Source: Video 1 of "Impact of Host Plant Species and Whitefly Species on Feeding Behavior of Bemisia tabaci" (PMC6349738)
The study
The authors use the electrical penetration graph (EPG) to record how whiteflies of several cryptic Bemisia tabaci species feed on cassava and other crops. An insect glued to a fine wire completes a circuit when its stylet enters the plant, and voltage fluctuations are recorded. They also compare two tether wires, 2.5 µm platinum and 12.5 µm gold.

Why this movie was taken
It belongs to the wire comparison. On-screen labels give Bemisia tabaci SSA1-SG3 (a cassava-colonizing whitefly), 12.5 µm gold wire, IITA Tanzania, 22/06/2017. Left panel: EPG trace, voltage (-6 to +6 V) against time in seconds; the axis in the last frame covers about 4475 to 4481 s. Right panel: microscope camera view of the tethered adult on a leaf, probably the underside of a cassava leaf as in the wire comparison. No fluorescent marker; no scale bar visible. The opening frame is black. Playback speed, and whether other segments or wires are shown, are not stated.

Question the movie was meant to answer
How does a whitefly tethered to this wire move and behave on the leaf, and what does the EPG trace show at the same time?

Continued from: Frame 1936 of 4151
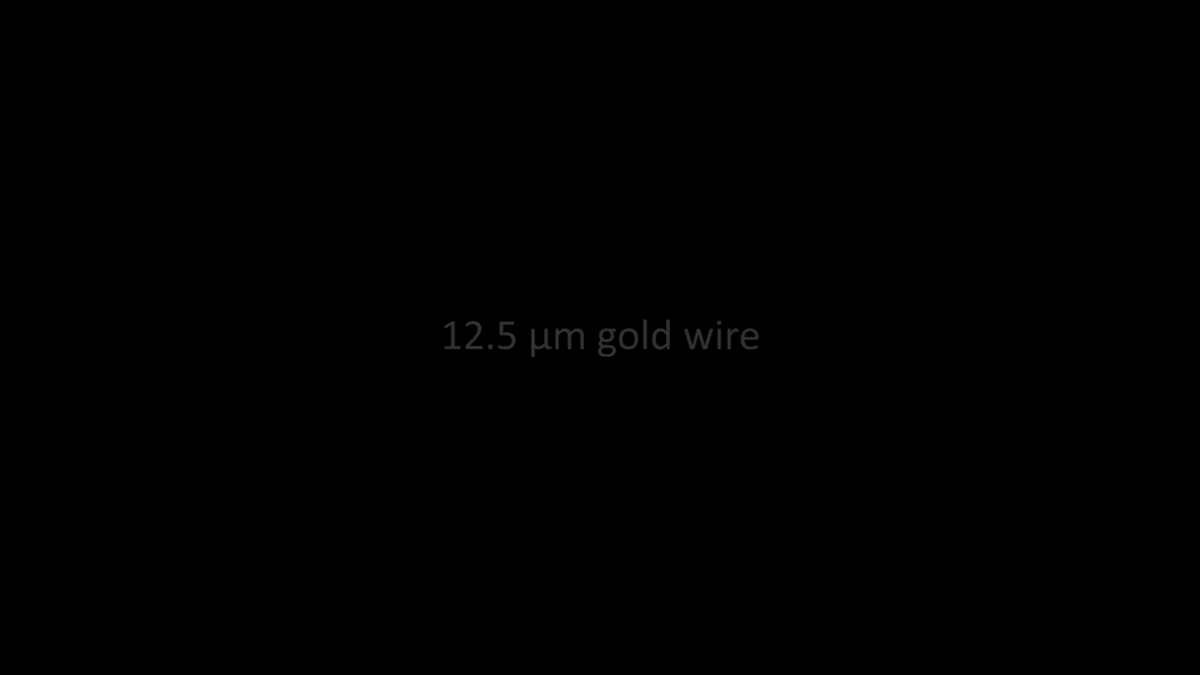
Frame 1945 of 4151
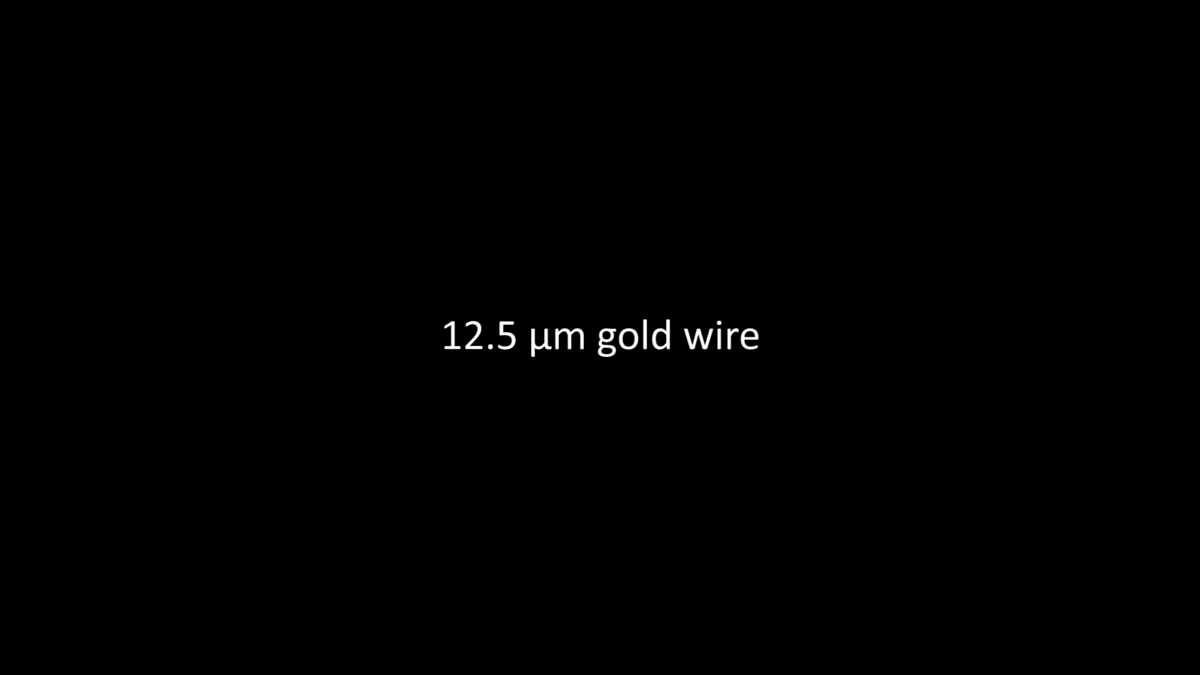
No whitefly, leaf or EPG trace is visible in this interval, only the title announcing the 12.5 µm gold wire, so it adds nothing about movement or probing and leaves the expected cost of the stiffer tether untested.

When the insect reappears, two effects of the wire should be kept apart. If it mainly hinders the legs, the whitefly should step or turn less freely, or be pulled off its line, while the EPG stays near 0 V. If it disturbs feeding, the labium or body should shift during a probe, and the voltage should drop to baseline as the stylets lose contact. A quiet, steadily probing insect would show neither, because a settled whitefly barely moves against its tether. Its stillness alone would therefore not tell us whether the wire restrains it.

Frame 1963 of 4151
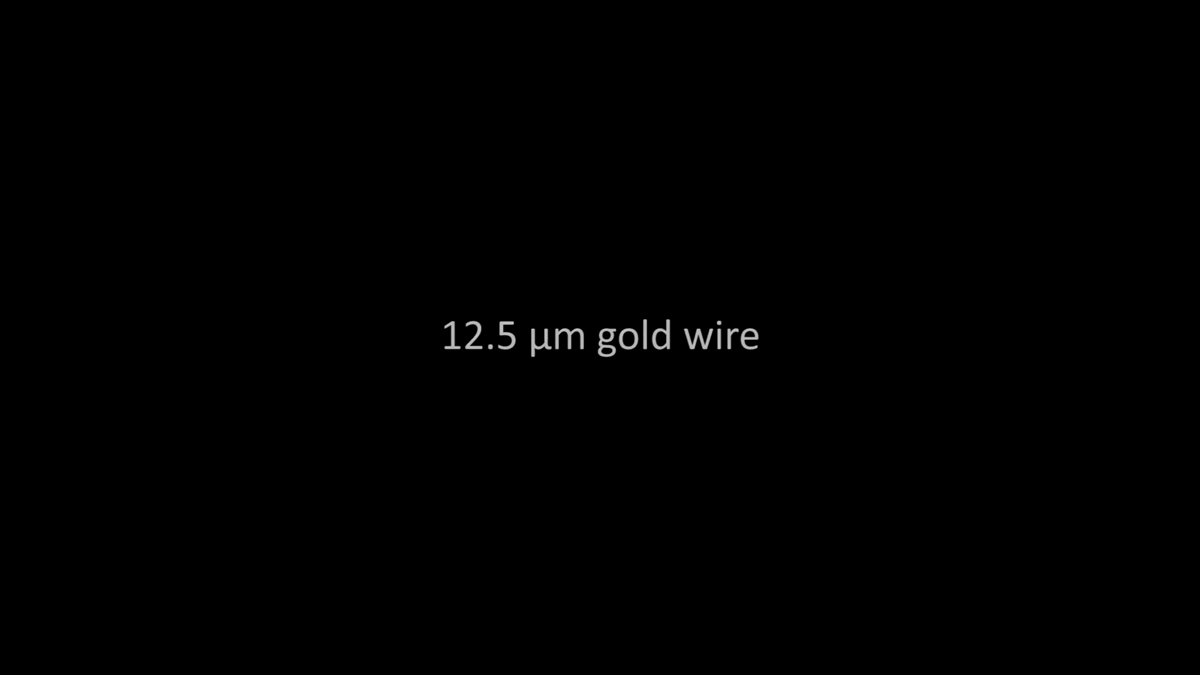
The whitefly on the gold wire has not yet appeared. The title card is only fading out, with no insect, leaf or EPG trace visible, so its movement and feeding remain unknown and the effect of the stiffer tether is still untested.

When the clip opens, the first thing to establish is whether the insect is already probing. If its stylets are in the leaf, they and the surrounding salivary sheath would probably help hold the head in place, and a tether load could go unnoticed. The more revealing moments would be walking, turning or settling before a probe, when the legs alone must work against the wire.

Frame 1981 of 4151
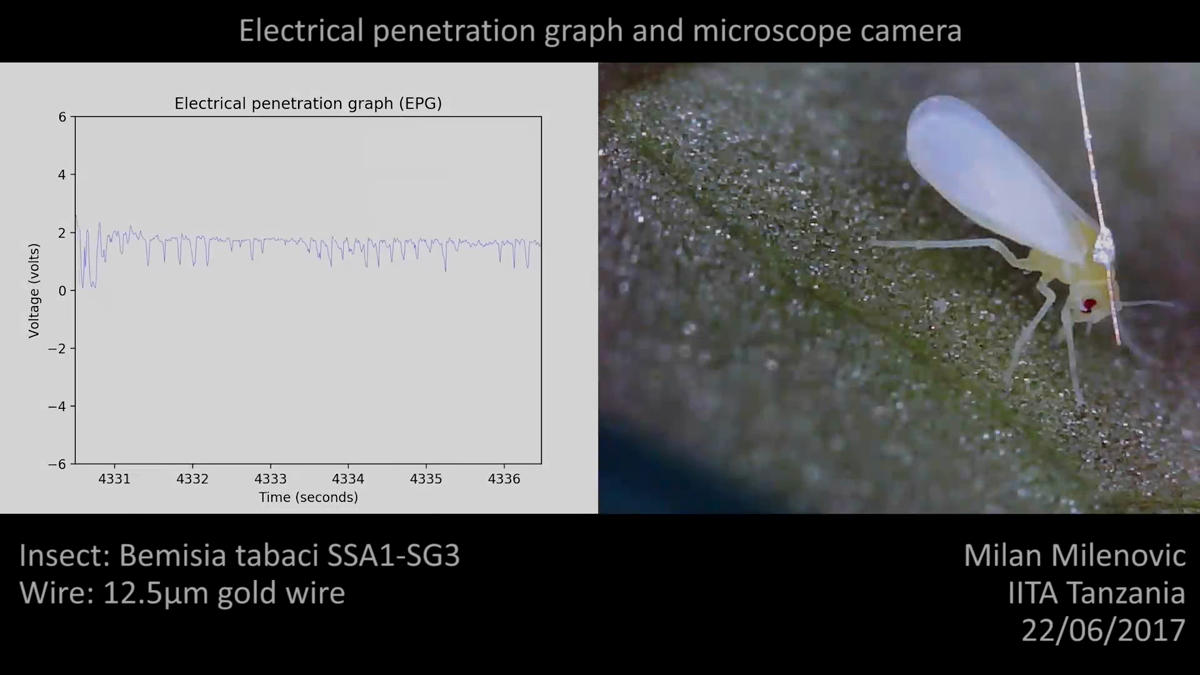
The whitefly on the gold wire is already probing when the clip opens. Its EPG sits near 1.7 V, where an insect out of the plant should be near 0 V, so stylets and plant probably share a closed circuit. The head is lowered toward the leaf and the legs are braced, with a short pale labium just showing below the head, though its contact with the leaf is not resolved.

The trace stands near 1.6 V where it begins, at about 4330.3 s, then swings between about 0 and 2.5 V until 4330.9 s before giving way to a plateau broken by brief dips of up to about 1 V, at times about six per second. The swings could mark an unstable moment of stylet contact or movement, but as the voltage was already raised they need not be the start of the probe. The dips probably reflect rhythmic conductance changes from stylet movement or saliva flow, resembling those before the platinum insect's withdrawal. There is no sustained drop to suggest cell puncture.

The wire is glued to the thorax, with its free end beside the head. It has not prevented probing, but a single view cannot show whether it hampers walking.

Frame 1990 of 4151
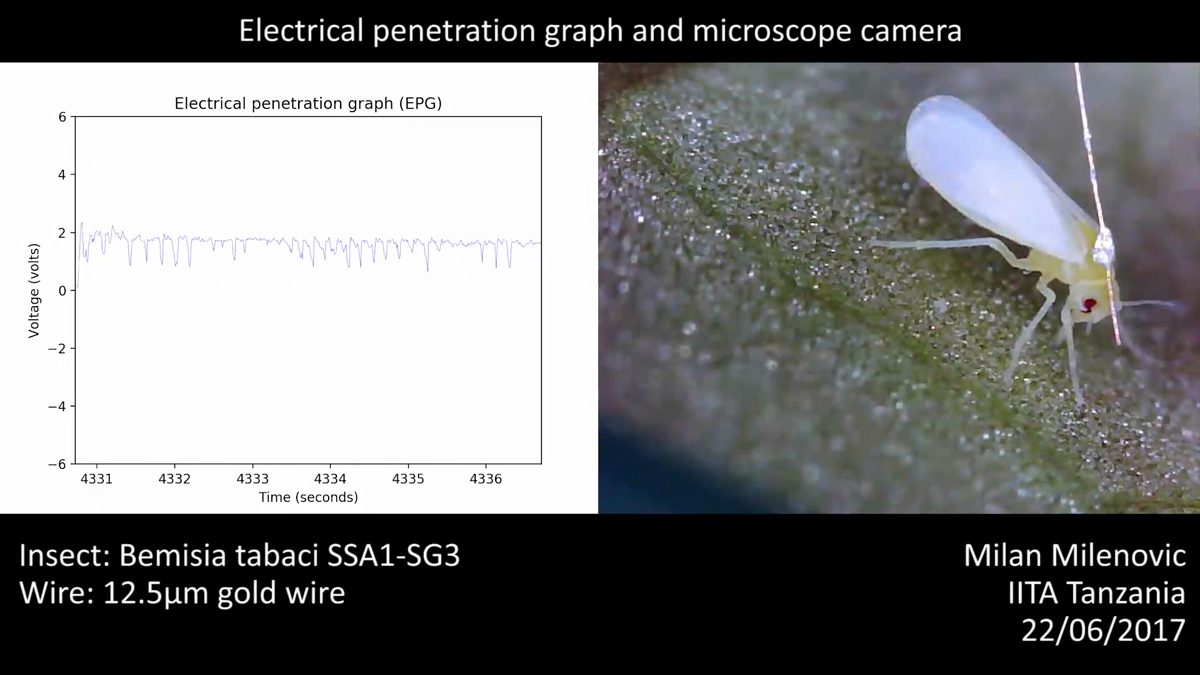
The whitefly on the gold wire did not visibly change: its head, legs and visible antenna hold the same pose while the EPG advances by about 0.2 s and stays near 1.6 V, consistent with its stylets remaining in the leaf.

The newest stretch of trace has no dip, so this interval pairs a still insect with a quiet moment and cannot show whether dips coincide with body movement. Across the displayed 6 s, the dips come in bursts separated by quieter spells of up to about half a second. Intermittent stylet movement or salivation could produce that pattern, as could small changes in electrical contact, and the stylets themselves are hidden. The voltage recovers to the same plateau after each dip, so the insect-plant circuit probably remains closed.

The stillness does not separate a settled, probing insect from one restrained by the stiffer wire.

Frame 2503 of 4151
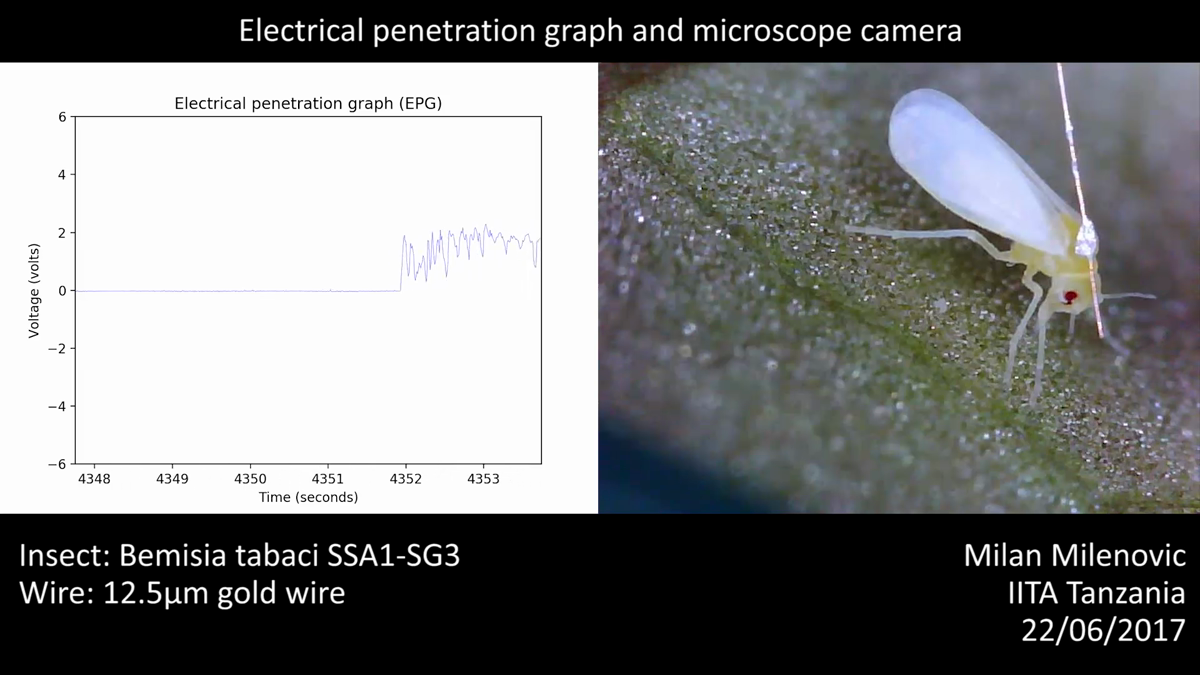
The whitefly on the gold wire ends one probe, shuffles back over several seconds and starts another. At about 4342.5 s the EPG falls from its 1.6 V plateau to 0 V, so the stylets have probably left the leaf. A faint sway of head and thorax, about 1% of body length, begins about a second earlier. The clear shift follows: within half a second the body starts backward, a hind leg and then a foreleg are re-placed, and by about 4348 s it has moved by less than a tenth of its length, with more of the pale labium showing below the head. The larger movement thus comes after the stylets leave, which argues against the wire having dragged the body off its probe, though a small tug cannot be excluded.

The whitefly then holds still for about 4 s, until the voltage jumps at about 4352 s, swings between 0.3 and 2.2 V, and settles near 1.8 V. The swings at the clip's opening look similar, but voltage was already raised before them, so the first probe lasted at least 12 s and its start is unknown. Nothing indicates phloem contact. The stiffer tether permits small steps and repeated probing; whether it shortens probes remains unknown.

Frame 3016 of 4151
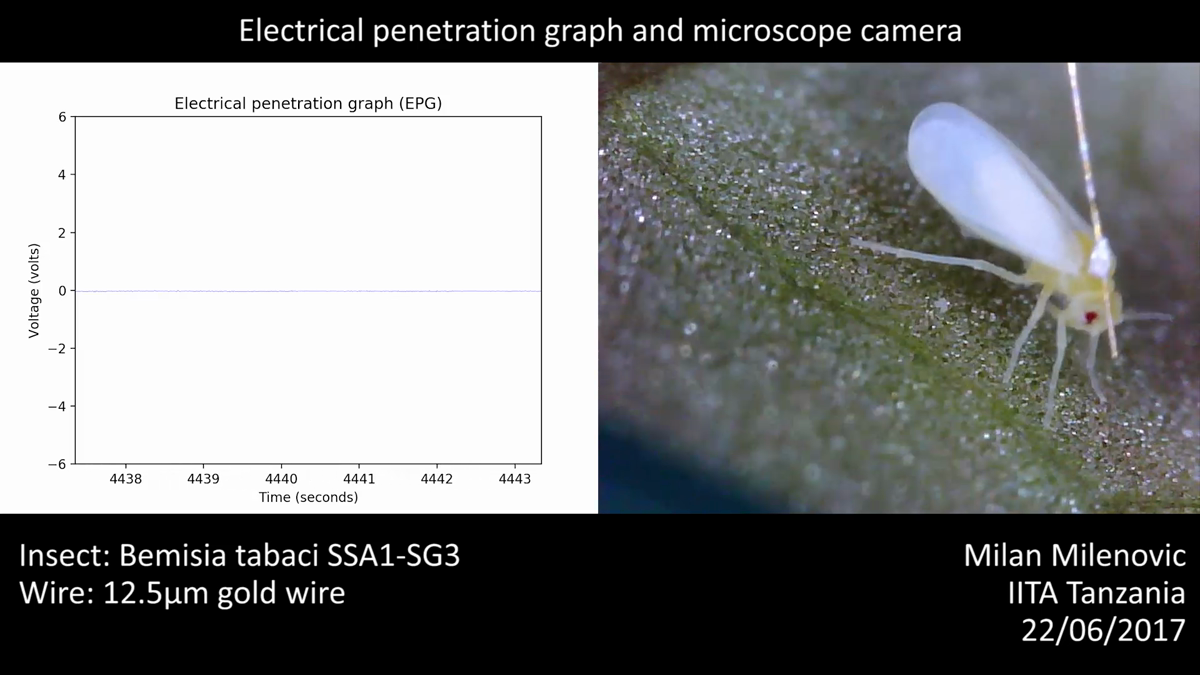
The whitefly on the gold wire makes a longer second probe, withdraws and repositions. After the irregular onset at 4352 s, the EPG settles near 1.7 V. From about 4365 to 4380 s, shown speeded up, the whitefly produces dense dips down to about 0.3 V, roughly six per second, while its stance holds. Such a rhythm probably reflects repeated stylet movement or pulsed saliva altering conductance. By about 4385 s the dips thin out into short bursts on a plateau near 1.5 V. The trace is continuous and no sustained drop marks a cell puncture or phloem contact. Unlike the platinum insect, the whitefly does not let its head sink: its height stays fixed for over a minute.

Movement begins before the stylets leave. By about 4431 s the head and thorax have risen slightly, soon by about 4% of body length, and a foreleg is re-placed more than once, while the voltage still holds. At about 4436.2 s it falls to 0 V, ending a probe of about 84 s. The whitefly then sways and steps, and only after about 4442 s shifts forward by roughly a tenth of its length. Rising first may be part of pulling the stylets out; a tether pull is also possible. The gold tether permits this movement, but it could still resist or bias it.

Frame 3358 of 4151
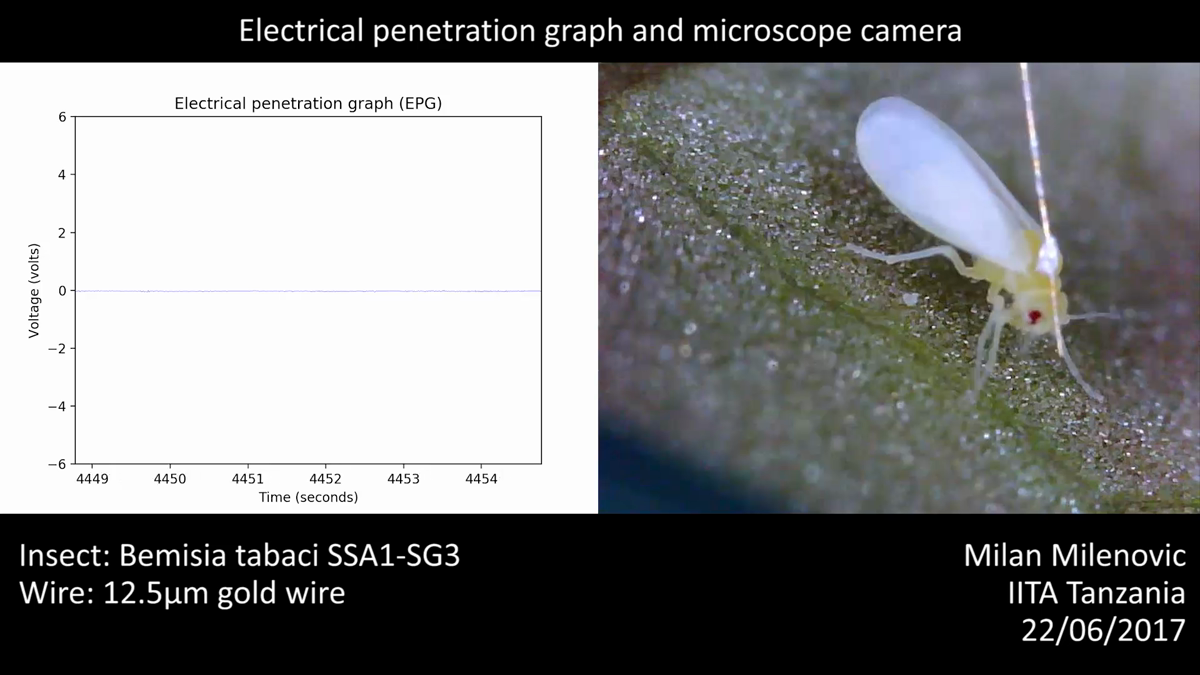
Between probes, the whitefly on the gold wire probably grooms, then steps sideways, with its stylets still out of the leaf. Its wings begin to part by about 4447 s. From about 4448 to 4451 s the abdomen is raised and curled between them, while the near hind leg sweeps repeatedly along the body and the far hind leg is lifted at times. The front and middle legs appear to support the lowered head.

In other work, whiteflies draw their hind tibiae across wax plates on the abdomen and spread the wax particles over the body (PMC11303819). That fits the alternating hind legs and curled abdomen, but no wax is seen being transferred, so cleaning, honeydew disposal or a reaction to the glue are alternatives.

By 4452.7 s the wings have closed and the head has lifted; within 2 s the body shifts sideways and backward by about a fifth of its length, toward the vein. As it steps, a hind foot touches a loose pale flake on the leaf, which has moved by the next view. The flake lay there before grooming, so it is not evidence of wax or honeydew release. The EPG stays near 0 V throughout. The thoracic attachment therefore permits wing spreading and stepping, though a wire influence on this shift remains possible.

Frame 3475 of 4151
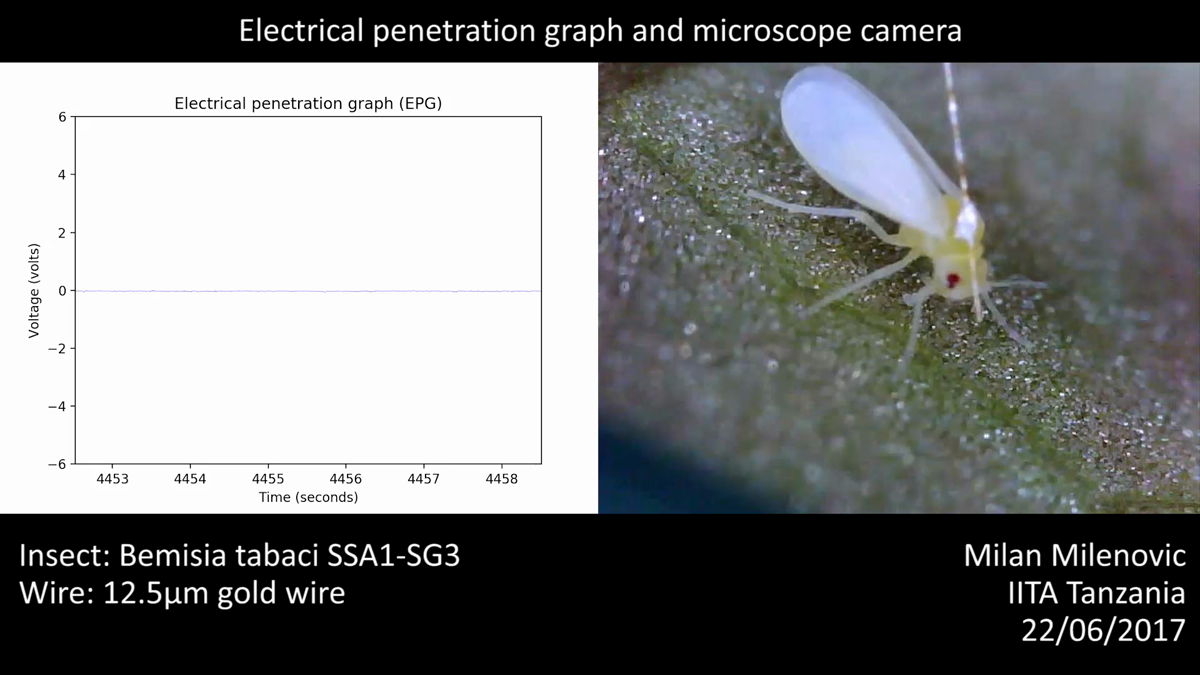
The whitefly on the gold wire backs up with a sidestep toward the vein, its stylets still out of the leaf, as the EPG stays flat near 0 V to about 4458.5 s. It first sways slightly forward and back over planted feet. Its near-side middle leg then swings out toward the rear, its far foreleg is re-placed, and finally its hind foot, fixed until about 4457.8 s, is set farther back. The body has by then shifted about a third of its length, mostly backward.

This leg-by-leg stepping suggests that the legs carry the move and are not simply sliding under a drag. The wire moves with the thorax, so its force cannot be judged. However, the whitefly also moved backward in the previous shift, so a steady bias from the stiffer tether is possible. Repositioning toward the vein for another probe is the alternative; labial contact with the leaf is unresolved, so testing of the surface cannot be shown.

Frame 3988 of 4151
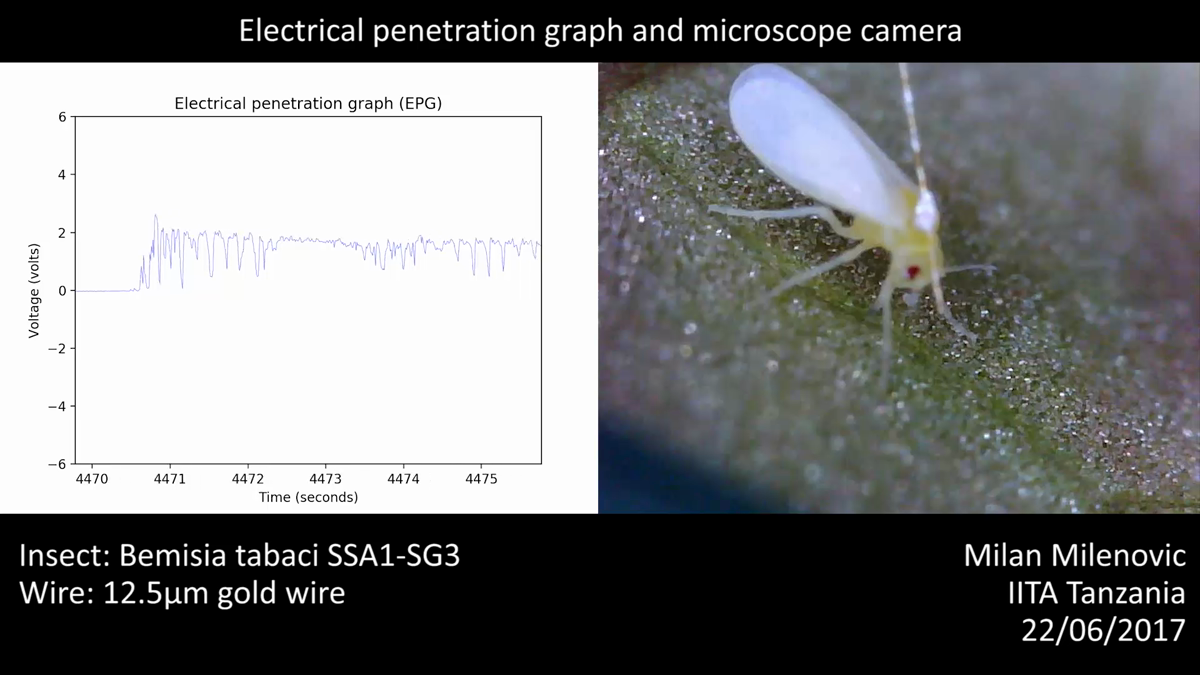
The whitefly on the gold wire settles after its sidestep and starts a third probe. It shifts slightly more by about 4462 s, dips its head and thorax forward toward the leaf at about 4464 s over a planted hind foot, and draws back by about 4467 s. This could be surface testing or postural adjustment; the labium cannot be resolved, because the pale shape now showing below the head is the loose flake its hind foot had moved earlier, still lying on the leaf. The stance then holds for about 3 s before the EPG leaves 0 V at 4470.6 s.

Voltage climbs in steps to 2.6 V, falls in sharp dips for about 1.5 s, runs quietly near 1.7 V for a second, then dips again. The body stays fixed throughout, so the work is probably done by stylets and saliva inside the leaf, in bouts.

This onset resembles the second probe's, about 34 s after that probe ended. Settling before probing favours repositioning over continued dragging by the stiffer wire, although gripping feet could resist a steady load. No phloem contact is indicated.

